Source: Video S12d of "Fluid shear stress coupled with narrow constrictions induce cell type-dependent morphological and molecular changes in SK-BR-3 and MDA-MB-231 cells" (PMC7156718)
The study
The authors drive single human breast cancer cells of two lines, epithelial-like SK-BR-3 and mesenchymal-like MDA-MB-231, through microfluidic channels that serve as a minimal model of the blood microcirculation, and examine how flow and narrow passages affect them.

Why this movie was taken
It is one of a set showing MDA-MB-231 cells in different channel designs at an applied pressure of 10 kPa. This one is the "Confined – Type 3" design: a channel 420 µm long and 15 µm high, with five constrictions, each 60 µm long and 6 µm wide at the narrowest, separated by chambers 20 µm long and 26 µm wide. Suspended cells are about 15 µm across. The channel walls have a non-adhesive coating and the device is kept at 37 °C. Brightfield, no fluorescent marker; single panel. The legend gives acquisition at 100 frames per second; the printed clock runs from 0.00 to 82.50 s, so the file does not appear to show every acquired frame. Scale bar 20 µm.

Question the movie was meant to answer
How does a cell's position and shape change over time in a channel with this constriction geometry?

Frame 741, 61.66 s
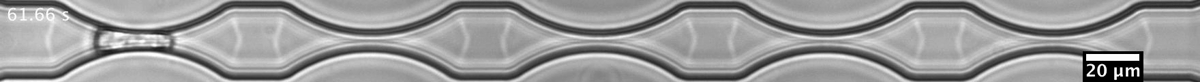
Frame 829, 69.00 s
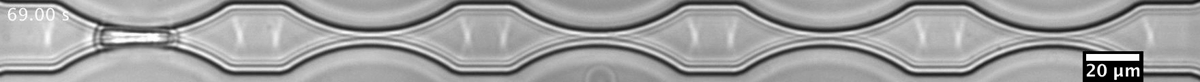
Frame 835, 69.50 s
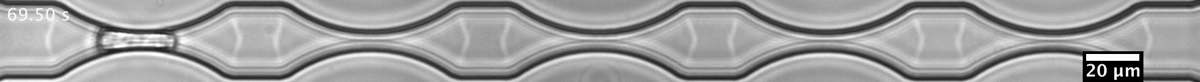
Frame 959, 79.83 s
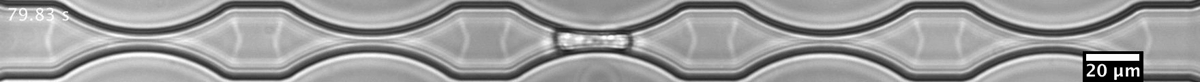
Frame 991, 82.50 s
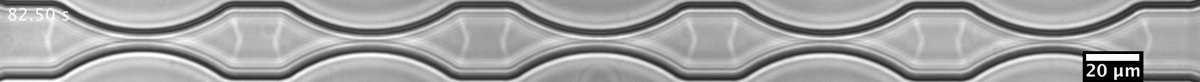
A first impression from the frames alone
Creep while spanning the neck is no faster in throat 3 than in throat 1, so only the entry step was shortened. Seen: in both throats the cell reaches a nearly even slab about 29 µm long with its midpoint about 2 µm short of the neck. In throat 1 it creeps at about 0.15 µm/s there; in throat 3 it advances by less than about 0.5 µm in 4 s, which is the same or slower. The move from funnel pose to this pose took about 70 s in throat 1 but, after the funnel hold in throat 3, happened between neighbouring sampled times. Inference: the apparent memory acts on entry, when the rear must be reshaped from wedge to slab, and not on sliding through the neck. Two resistances with different histories would fit, for example a cortex or nucleus that has yielded during entry and a wall friction or thin-film drag that has not changed. A general rise in pressure should speed up both steps.

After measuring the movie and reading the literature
One later neck held the cell like the first
In one cancer cell squeezed through a row of narrow necks, creep near the third neck was about as slow as at the same point of the first, but the cell shot through that point at the second and fourth necks, so the movie does not show that only entry became easier.

A suspended breast cancer cell forced into a neck narrower than itself becomes a plug: it reshapes its wide rear, then slides. The first reader proposed that, after one long squeeze, only reshaping got easier. The tests that would settle the cause (pressure record, nuclear label, altered lubrication, more type 3 cells) cannot be run here.

The narrow measurement holds in one of four later throats of one cell. From 6.6 to 4.8 pixels short of the third neck the cell creeps at 0.48 px/s (0.44-0.52); at that position in the first neck, at 0.39 px/s (0.35-0.43). Interior texture gives 0.47 and 0.42. The third neck is thus similar or slightly faster, and the advance is 0.65-0.7 µm, not below 0.5 µm. Both holds end in sudden release at a similar place, within about 1.4 pixels. Entry took about 71 s in the first neck, and a 0.33 s hold and one jump in the third.

The inference does not hold. In neck two the cell jumped from 16.9 pixels before the neck to 6.9 beyond it in one sampled step; in neck four it was first seen 9.6 beyond. The band occupied for 27 and 24 sampled frames in necks one and three has none in two and four. Sliding there was not generally unchanged.

S12c, one cell in the 40 µm design, tests the idea at every frame. Near-neck dwell fell from 27 frames to one or two in six of six later throats. Entry fell further, from 100 frames to one. The milder statement, that entry shortens more than neck passage, survives, but rests on single-frame counts.

The best account (inference) is stop-and-go passage of a pre-shaped plug with variable arrests. Against it, necks one and three agree closely, and S12c's residual slow points lie near the neck, as the reader would predict. Fluctuating pressure remains possible, and neck three has the smallest fitted gap, by at most 0.16 µm. Nothing separates cortex, nucleus, wall friction or film.

Two cautions: the printed clock runs at 12 frames per second where S12c's runs at 100, so absolute speeds may be off 8.3-fold, although ratios stand. By either clock the cell is slower than the times plotted for this line and geometry, so it is unusual.

The source reports first-constriction arrest, easier later passage and deformation memory, pooling later constrictions. Entry and transit phases are separated for a single constriction in PMC6255798. This is a modest case of known behaviour.

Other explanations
1. Entry remodelled, neck friction unchanged (the reader's). For: 1 later throat of this cell (throat 3), and S12c's residual slow points near the neck. Against: throats 2 and 4 cross the band within one sampled step; S12c near-neck dwell falls in 6 of 6 later throats. About 0.10 in strong form; the weak form (entry shortens more than neck passage) is compatible with both cells.
2. Fluctuating driving pressure, for example neighbouring parallel channels plugging or clearing (parallel channels in Fig. 1a). For: jump-and-stop motion, including stops past the neck where the channel widens. Against: creep between jumps is smooth and the source pressure was controlled. Untestable here. About 0.18.
3. Throat-to-throat differences in shape, height or coating, or cell orientation. For: throat 3 has the smallest fitted wall gap, 17.5 px, versus 17.7-17.9 in the others. Against: the difference is at most 0.44 px (0.16 µm), fits were made at differing focus, and the hold in throat 2 is unexplained. Height and coating not measurable. About 0.09.
4. Focus or drift artefact. Focus jitter is real (6% sd), but texture tracking and focus-regressed fits agree and wall marks move only 0.2-0.3 px sd. About 0.03.

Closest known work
Nearest opened: PMC7156718 (source), same cell line and device, first constriction rate-limiting, deformation memory. Left as new: a per-throat, matched-position speed comparison in one cell, with a mixed outcome.
PMC6255798 (opened, passages): HeLa through one 7 µm constriction, slow entry, fast transit, slower exit as separate phases; no successive constrictions and no arrested creep.
PMC12313328 (opened, passages): HL60 through two successive narrow zones, smaller peak deformation in the second; channels wider than the cell, so no wall plug.
PMC4778142 (abstract only): deformation in two sequential constrictions with a chemical stimulus between.
PMC10673488 (abstract only): droplet transit-time theory for a slit.
PMC3651481, recalled as work on deformability and surface friction of cancer cells, could not be opened and is a lead only; it may already separate entry from friction-governed transit.

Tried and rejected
Drift and focus as the source of the similar speeds: rejected by wall-mark registration, focus-regressed fits and texture tracking. Duplicate frames: none among kept frames, minimum successive difference 1.7 grey levels. Throat width: fitted gaps agree within 0.44 px, but throat 3 is the smallest, so not fully excluded. Focus autocorrelation to settle the true frame rate: inconclusive. Edge tracking of S12b and S11 for matched-position speeds: not usable (debris, flicker; 70 ms sampling). Ten searches: checks returned almost only unrelated material and a check mostly so; no title or abstract returned described matched-position creep across successive throats. That is a limited search.

